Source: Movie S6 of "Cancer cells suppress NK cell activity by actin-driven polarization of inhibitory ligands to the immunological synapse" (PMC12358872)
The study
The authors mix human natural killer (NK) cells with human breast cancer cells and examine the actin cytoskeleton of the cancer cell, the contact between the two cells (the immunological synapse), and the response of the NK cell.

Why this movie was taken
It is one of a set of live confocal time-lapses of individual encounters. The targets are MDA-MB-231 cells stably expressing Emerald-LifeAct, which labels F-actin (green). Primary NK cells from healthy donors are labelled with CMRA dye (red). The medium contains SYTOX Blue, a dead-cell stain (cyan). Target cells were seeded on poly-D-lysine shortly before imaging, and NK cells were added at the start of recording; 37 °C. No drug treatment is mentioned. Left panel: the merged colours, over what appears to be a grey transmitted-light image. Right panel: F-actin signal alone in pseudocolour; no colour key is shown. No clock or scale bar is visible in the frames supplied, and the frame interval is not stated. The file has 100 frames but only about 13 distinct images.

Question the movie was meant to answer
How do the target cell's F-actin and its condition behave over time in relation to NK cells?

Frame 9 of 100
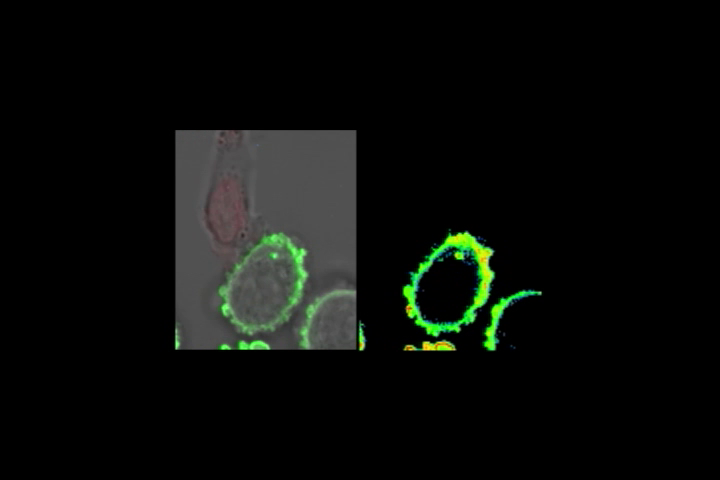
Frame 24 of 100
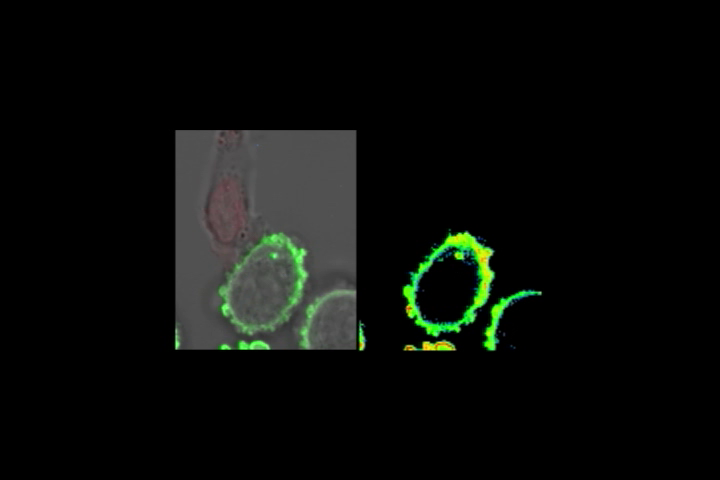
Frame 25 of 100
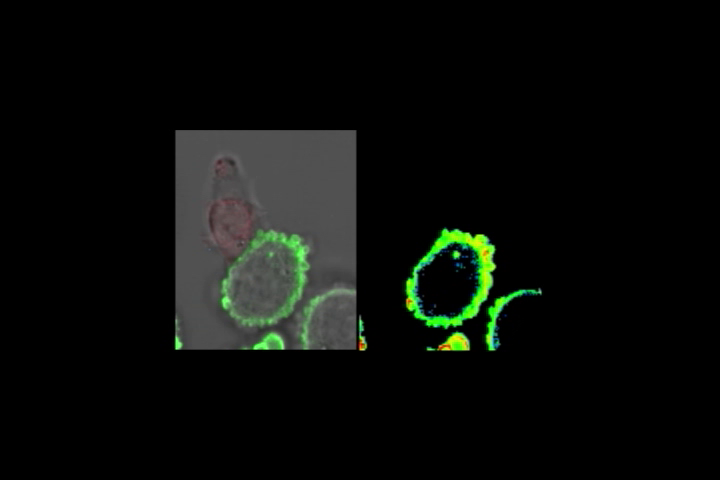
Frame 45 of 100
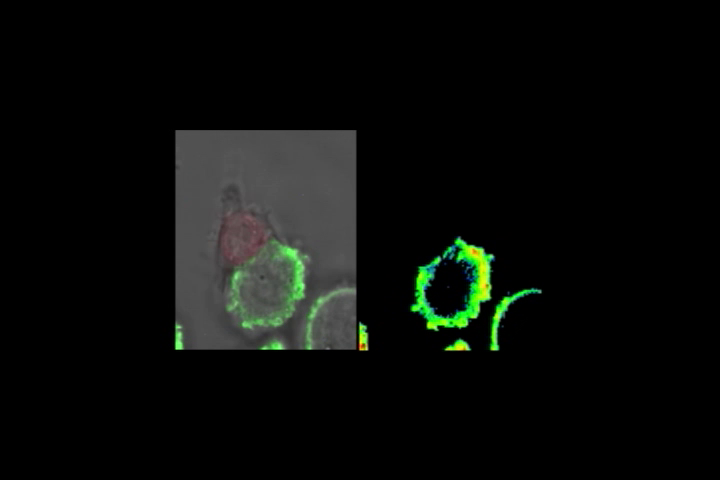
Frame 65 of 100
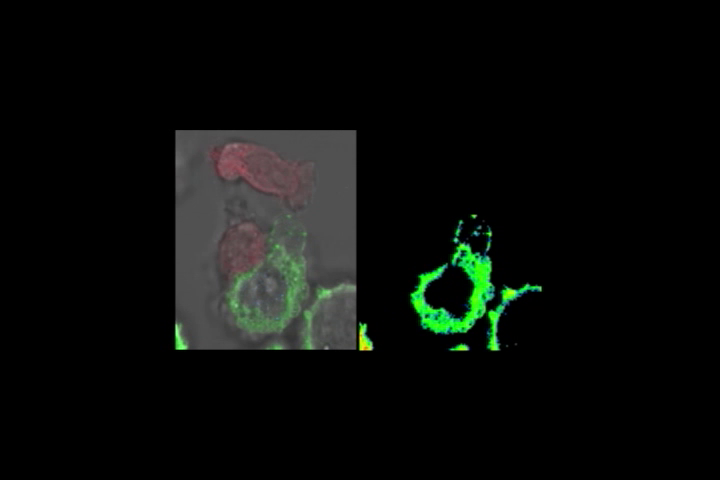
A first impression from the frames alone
Target F-actin thins and breaks under the NK cell while the far flank brightens, before ballooning. At frame 45 LifeAct at the contact is broken and much weaker than at frame 25, while the far flank is brighter and thicker. This is the opposite of the synaptic accumulation linked to resistance in earlier work. It precedes visible ballooning and SYTOX Blue. A pre-existing asymmetry toward the far flank is present from frame 1, so contact may amplify an existing polarity instead of creating one. Candidates are local disassembly, cortical flow away from the contact, mechanical stretching or early perforin and calcium effects (inference).

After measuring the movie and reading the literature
Cancer cell's actin shell thins under killer cell
In one of three filmed breast cancer cells that were killed, the actin layer just beneath the attached natural killer cell clearly fell to about half, one image (about a minute) before the cell ballooned and began to take up a dead-cell dye; the other two showed weaker dips within noise.

In one of three filmed targets that were killed, the actin shell clearly thinned where the natural killer (NK) cell touched it, one image before the cell ballooned. The other two killed cells dip in the same direction, but within their own noise. Tests that would settle it (3D imaging, a membrane marker, target calcium, perforin-deficient NK cells) are not in these data, and contact-by-contact measurement in surviving cells S1-S2 was not run.

The movie has six distinct images, about 66 s apart by the source figure; 'frame 25 to 45' is one step. In it, LifeAct in the contact sector falls from 473 to 222, after 386-473 before. The largest loss of any sector (log2 -1.46) sits inside the NK-facing arc; in surviving cell S3 no sector falls below -0.83 in 35 steps. The neighbour is steady, so bleaching or gain is not the cause. The arc is dim and patchy, not empty.

The claimed far-side brightening does not clear control variation: +28% at most, while total signal falls 22% and the section contracts. The asymmetry did precede contact: that sector was 0.68 of the cell mean, and polarity only returned from 0.15 to 0.24, near its starting 0.22. Balloon and first SYTOX rise come in the next image.

In S4 and S5 the contact/opposite ratio dips from 0.95 to 0.48 and 0.79 to 0.37. Against weight on these: S4's ratio was 0.63-0.68 shortly before and recovers in one image, and equal or larger swings occur elsewhere. In surviving S3, one of three detected NK arcs fell by -0.49, as much as S4. S1-S3 otherwise show accumulation by eye.

What is seen is local loss in one plane, contraction and order of events. That F-actin was truly lost as an early part of killing is inference, about 55% for this cell. The main rival is tilt or indentation: section area shrank 31% in the same step and an internal landmark vanished. Stretching cannot be separated. Mechanism is untested.

The source displays the thinning in Fig. S1F but calls these cells 'little or no F-actin remodelling'. Fig. S1A-B, surviving cells, was not opened. In papers opened, synaptic actin depletion is described for the lymphocyte side, and cortex weakening before blebbing is a known kind of event. What is new is the measurement, in one cell.

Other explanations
1. Optical-plane effect (about 22%): the NK cell tilts, indents or lifts the target. For: section area -31%, lost internal landmark. Against: the rest of the rim stays sharp and the neighbour unchanged. Not testable in one plane.
2. Mechanical stretching or flattening (about 15%): folds smoothed at the contact. For: the contact becomes flat and that sector was already thin. Against: peak also halves and the arc is patchy. Not separable without a membrane marker.
3. Cortical flow to the far flank (about 5%): flank gain is within control variation and total falls 22%; no tracking possible.
4. Bleaching, gain, compression or repeated frames (about 3%): neighbour stable and both panels agree; repeated frames only mean the event is a single step.
5. An actin-poor face decides which cells die: true of the contact sector in S6 before contact, not in S4 or S5, where the contact started at or above the sides in the first image (0.99, 2.12). Not supported as a rule.

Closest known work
NEAREST OPENED: PMC12358872 (source, opened in part): displays this thinning in Fig. S1F without describing it. Left as new: only its measurement, timing and comparison with a surviving cell, in one cell.
PMC10585106 (same group's review, opened in part): synaptic accumulation linked to resistance; in the passages read depletion is discussed on the lymphocyte side, not the target side.
PMC8181408 (CLL cells, keyword only): targets without an actin response bleb and take up SYTOX; no local depletion in the returned passage.
PMC6563383 (review, keyword only): actin depletion on the lymphocyte side.
PMC9110820 (review, keyword only): target accumulation in resistant but not susceptible cells; a cited title links granzyme B cleavage of ROCK II to blebbing, untested here.
PMC4448150 (search abstract only): synaptic cortical actin reduced within 1 min, in the killer T cell.
PMC7028084 (search abstract only): partial Arp2/3 loss weakens the cortex and triggers blebs in T cells.
Al Absi 2018, the original report, not read; known by citation. So absence from print is not established.

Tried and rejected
The cell mask failed once the cell ballooned and was replaced by rays from set centres. S4/S5 profiles with a wrong centre were discarded and repeated with corrected and automatic centres; dim S5 is noisy and late steps are not used. The S3 control detected an NK-facing arc in only 3 steps, so it serves mainly as an all-sector null from a different cell; one of the 3 was negative, -0.49. S6's earlier -0.81 at 240 deg may include adjacent bright debris (inference; seen near there). Cortical flow rejected: flank gain within control range, total falls. Contact-matched measurement in S1-S2 and viewing Fig. S1A-B were not done; no calls remained.

